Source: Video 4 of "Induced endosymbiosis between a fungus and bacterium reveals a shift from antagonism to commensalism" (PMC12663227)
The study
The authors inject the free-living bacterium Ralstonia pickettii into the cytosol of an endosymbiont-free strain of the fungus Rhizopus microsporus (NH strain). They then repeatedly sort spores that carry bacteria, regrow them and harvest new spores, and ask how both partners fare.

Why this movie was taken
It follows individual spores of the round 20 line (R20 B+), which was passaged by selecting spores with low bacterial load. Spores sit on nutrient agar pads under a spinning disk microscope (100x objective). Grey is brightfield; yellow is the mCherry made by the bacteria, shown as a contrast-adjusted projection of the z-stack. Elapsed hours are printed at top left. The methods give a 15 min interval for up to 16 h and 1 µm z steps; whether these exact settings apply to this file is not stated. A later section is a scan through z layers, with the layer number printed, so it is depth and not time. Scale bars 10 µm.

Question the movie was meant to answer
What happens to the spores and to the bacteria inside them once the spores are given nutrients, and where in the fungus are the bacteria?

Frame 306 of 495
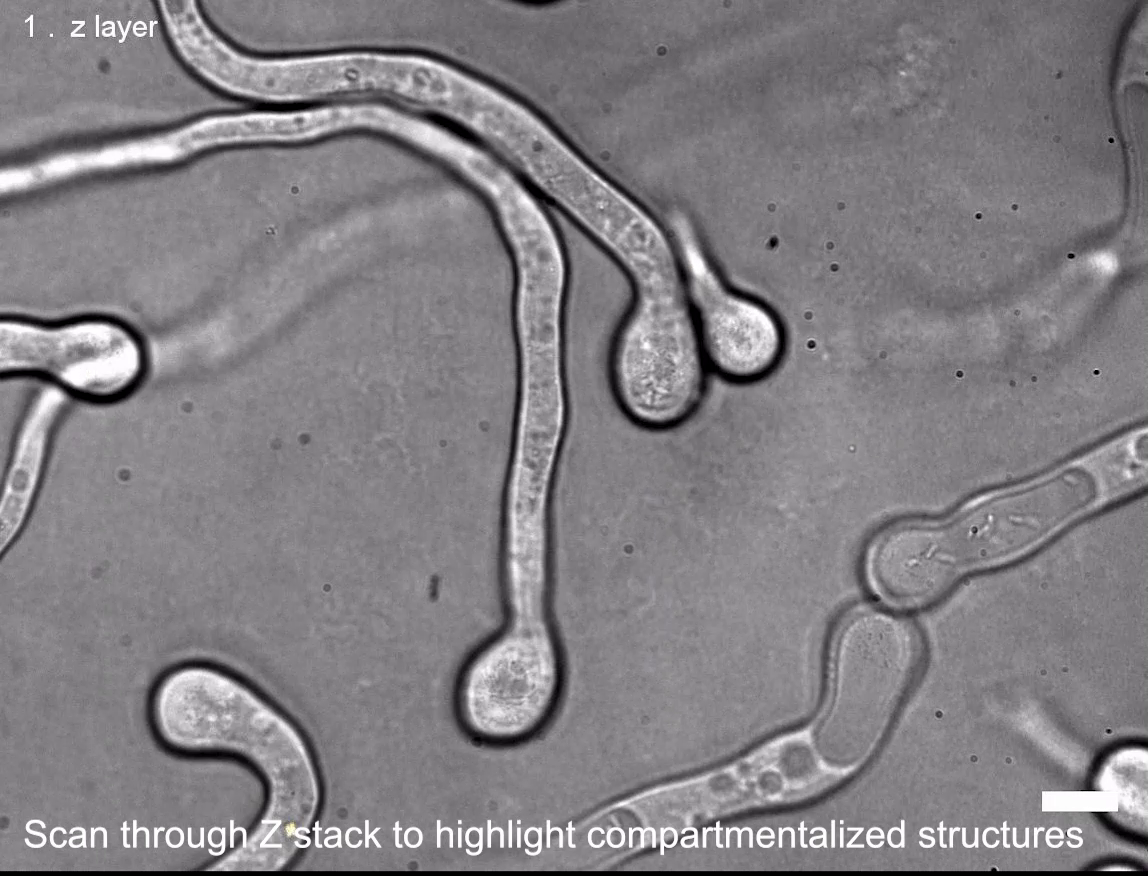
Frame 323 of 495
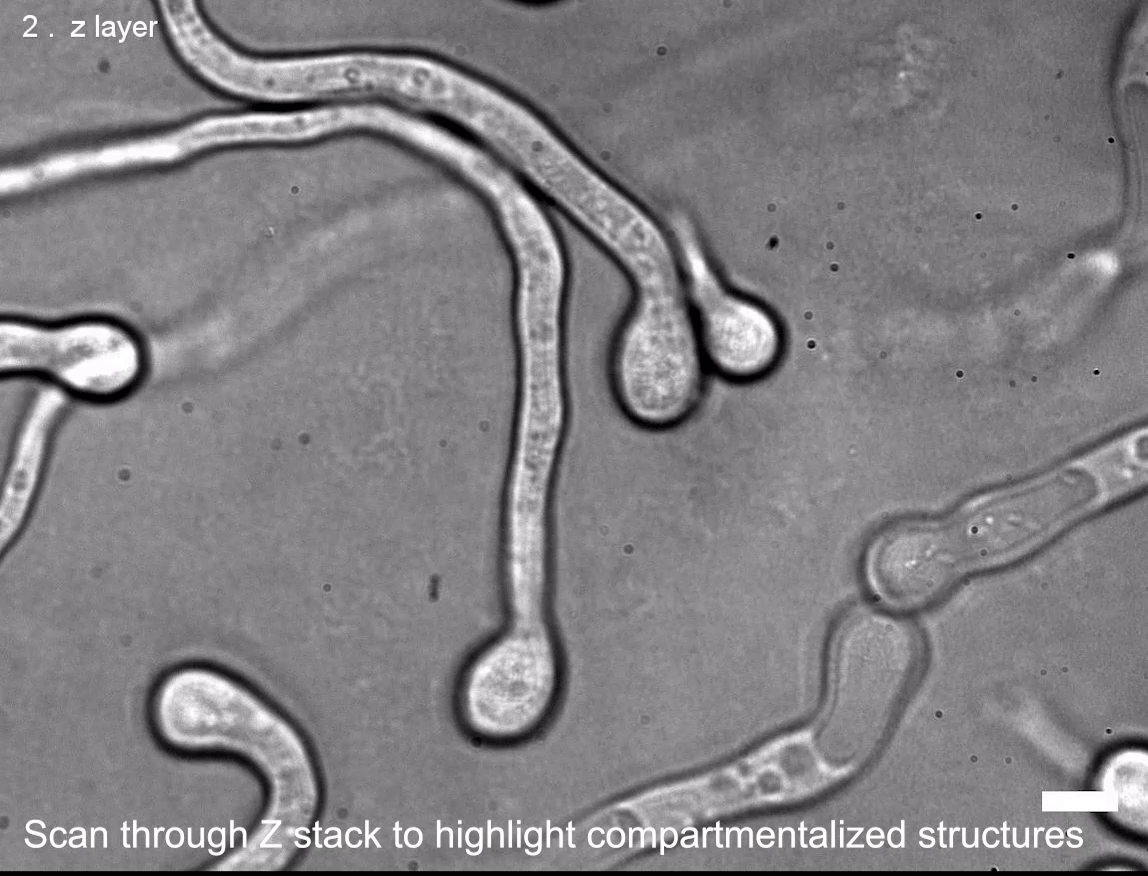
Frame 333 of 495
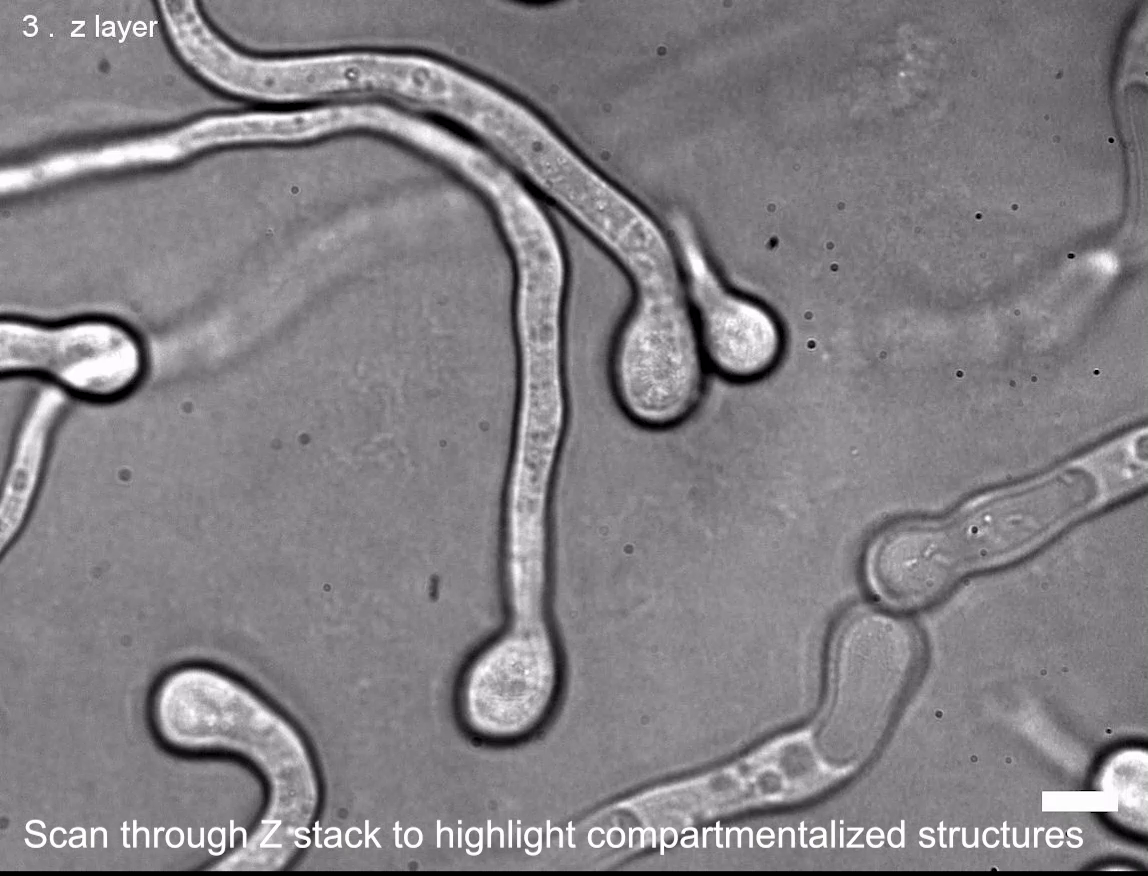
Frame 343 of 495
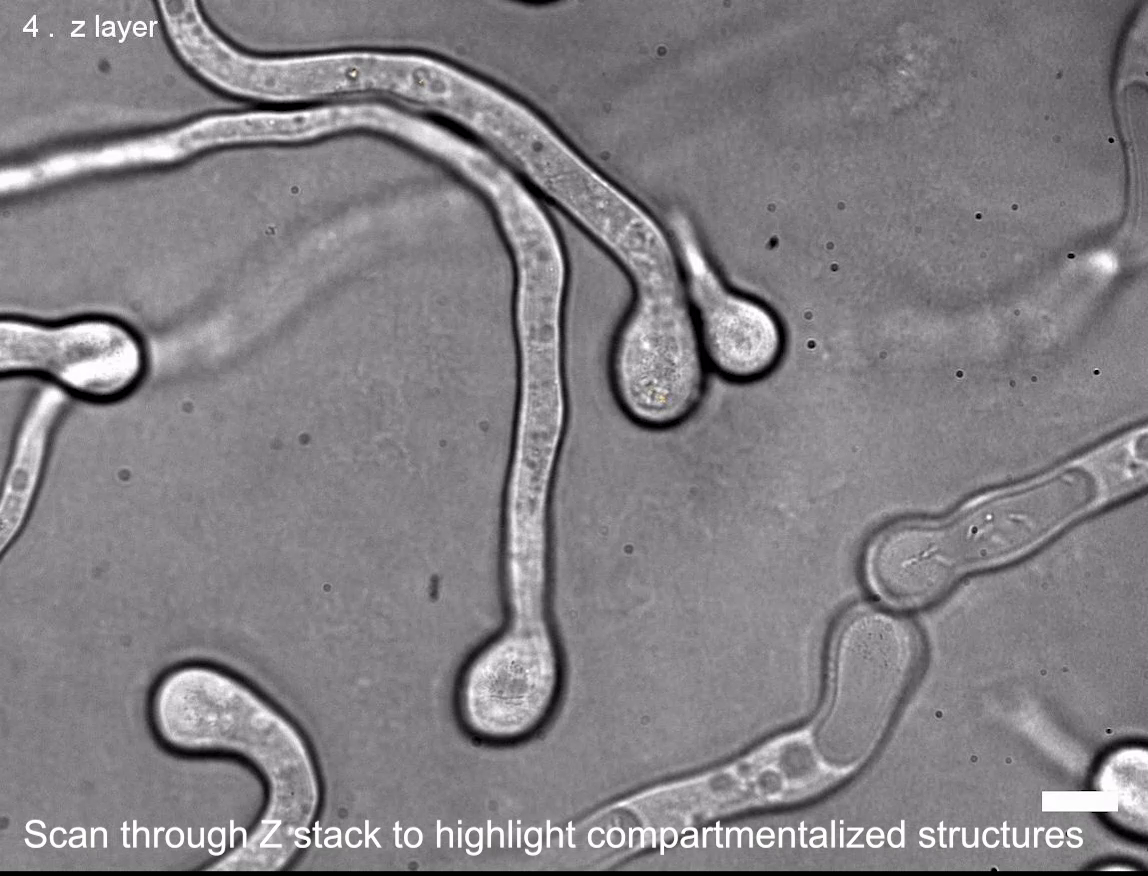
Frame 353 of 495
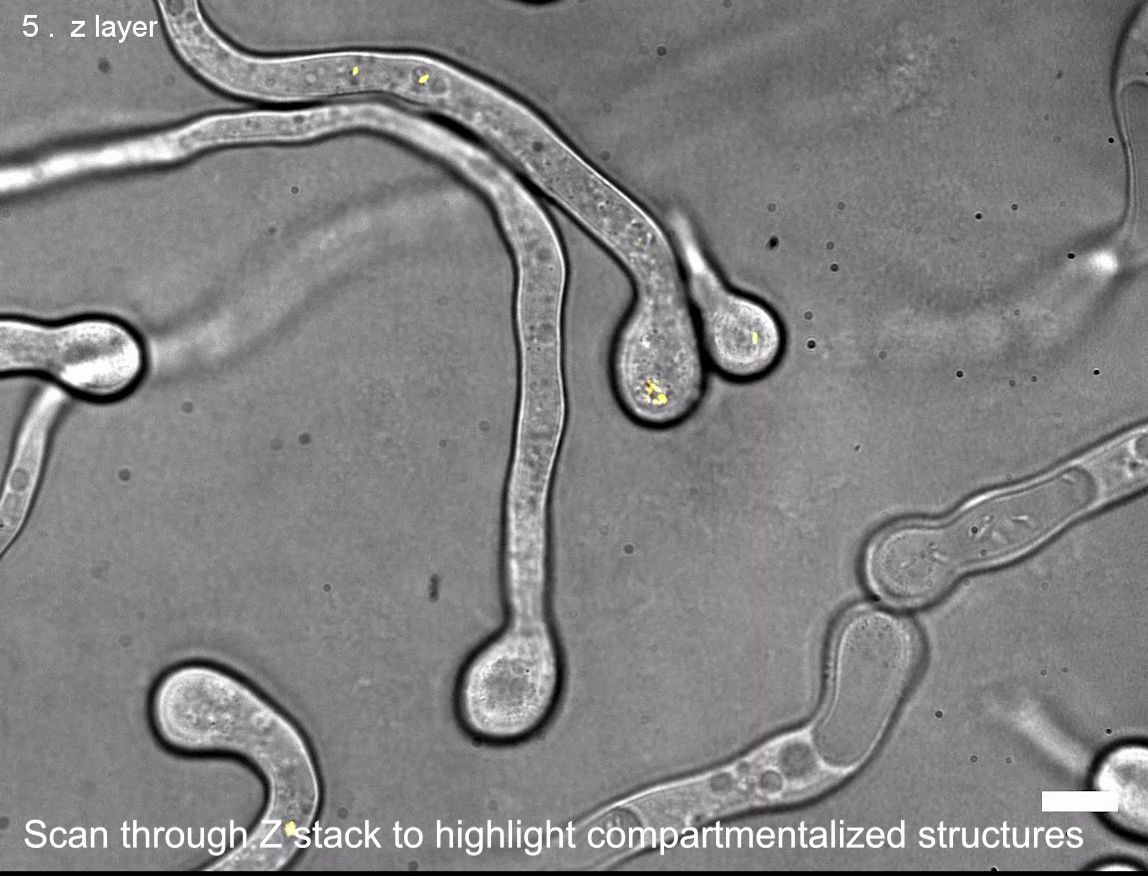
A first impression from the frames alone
A bacterial packet travels back toward the spore while it condenses. Seen: the neck packet in the depth scan did not form at the neck. At 10.5 to 11.25 h an elongated, outlined body holding a few mCherry cells lies far up the hypha. At 11.75, 12.5, 13.25, 14.0 and 14.75 h a similar body with mCherry inside or at its rim sits progressively nearer the spore, about 20 µm of travel in 3.5 h by the scale bar. Its outline shrinks from roughly 8 µm long to about 3 µm. A second, fainter granular patch with mCherry specks follows from farther up between 12.5 and 14.0 h. Established: hyphae grow at the tip, and cytoplasm and vacuoles can be moved in either direction by bulk flow or cytoskeletal motors. Inference: movement toward the spore, opposite to tip growth, suggests the fungus returns compartments with bacteria to old parts of the mycelium, or that cytoplasm flows back as vacuoles contract. Either would keep bacteria out of the growing front. Earlier notes described the shrinkage but not this displacement.

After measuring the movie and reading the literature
Bacteria-filled vacuole drifts back toward the spore
In one young fungal thread, a vacuole holding bacteria shrank and drifted about 23 µm back toward the spore, and some vacuoles without labelled bacteria drifted the same way, so backflow of cell contents is a likelier cause than special handling of bacteria.

Limits first. No test here separates flow from motors, and two automated trackers failed. Texture correlation found nothing at 15 min, and template matching agreed with my picks in only 6 of 15 steps even for the obvious bacterial packet. Positions therefore rest on unblinded hand picks, supported by mCherry centroids.

The packet itself is real, in one infected hypha. A single ringed body with mCherry is present in 16 of 16 time points from 11.25 to 15.0 h and moves 23.6 µm toward the spore. Background marks moved under about 4 px. The first reader's account needs two corrections. The body cannot be identified before 11.25 h. And it shrinks from about 9 to 4 µm by 12.75 h, stalls for an hour, then moves another 11.4 µm at constant size, so travel and condensation only partly coincide.

Is the fungus handling bacteria specifically? The evidence leans against it, on few objects. A second packet follows, and its steps match the first, outward reversals included (r=0.84, n=10), although its identity is unsure across 12.75 h. By hand, 3 of 3 followed vacuoles without mCherry in this hypha also move spore-ward; the tracker confirms one fully and one in part, and not the fastest, so I no longer claim that empty vacuoles are faster. In a neighbouring hypha with no mCherry at any of 61 time points, one vacuole drifts 11.8 µm toward its spore late on, while the packet moves 10.4 µm. Earlier that vacuole barely moved and once stepped outward, and its steps do not match the packet's. One unclear body in the infected hypha also moved outward.

The drift is not general. A second germling probably shows it, the left one does not evidently, and in the lower-right pair contents withdrew away from a spore. 'Empty' means without visible label, since rods lacking mCherry exist in this field.

My reading, about 65%, is passive backflow carrying vacuoles that already held bacteria. Vacuole shrinkage around 11-12.5 h may drive the first phase; this is inferred, and it cannot explain the later phase. Exclusion of bacteria from the growing front is untested.

The paper reports occasional vacuole-like sequestration in this movie and, separately, passive transport by mass flow, also visible in Video 2. Figs 1-3 do not plot the drift. In the same fungus, earlier work describes both bulk flow and probable motor transport of bacteria. What is left as new is one vacuole's backward path: modest interest.

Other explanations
1. Selective return of bacterial compartments by motors. For: direction opposite to tip growth; PMC11560845 infers microtubule transport of another bacterium; empty-vacuole evidence is small (tracker-confirmed D, part of R). Against: P1 and P2 share reversals; D, R and a vacuole in an mCherry-free hypha go the same way. About 15%.
2. Motor-driven movement of all vacuoles regardless of cargo. For: only vacuoles and packets could be followed; fine cytoplasm could not. Against: shared reversals fit flow more simply. About 15%.
3. Different bodies, or stage or focus artefact. Against for P1: ringed object in 16 of 16 time points, drift under 4 px. Under 3% for P1, about 20% for P2 across 12.75 h.
4. Displacement caused by the body's own condensation. Against: about half the travel is at constant size. Very unlikely.
Tests that would decide and cannot be run here: second-scale imaging, inhibitors, membrane label, and a view of the tips.

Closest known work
Nearest: PMC12663227 (source, opened in passages): vacuole-like compartments and, separately, passive bacterial bulk-flow transport. New here: the spore-ward travel of such a compartment and its timing relative to shrinkage, in one hypha.
PMC11560845 (opened in passages): same fungus; M. rhizoxinica moves bidirectionally, with and against bulk flow, probably also on microtubules; E. coli follows bulk flow. Differs: bacteria delivered to the cytosol, seconds scale, no vacuole transport in the passages read.
PMC6775453 (opened in passages): oomycete nuclei dragged passively with cytoplasm, and a daughter nucleus moving back toward the cyst. Differs: organism, cargo, cause.
PMC3004950 (abstract only): vacuoles in basal A. oryzae cells take up organelles by autophagy; no bacteria.

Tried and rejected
Texture cross-correlation at 15 min: almost no matches above its shuffled null, mostly near zero shift; it did not recover visible vacuole motion, so it is uninformative. Template tracking: failed on P1 in 9 of 15 steps, so only its agreements are used; 0 of 3 for E, whose 'faster than the packet' claim is withdrawn, as is the empty-versus-bacterial rate comparison of a check, which leaned on E. Control steps do not correlate with P1. Lower-left germling: a patch with mCherry goes spore-ward about 11.5-12.5 h while a large vacuole shrinks; identity uncertain. Left germling: packet stays in the spore, no clear drift. Lower-right pair: contents withdrew away from the spore in the lower one; a clear spore with rods lacking mCherry in the upper one, so vacuoles called empty may hold unlabelled bacteria. Seven of ten searches used; absence from print is not established.

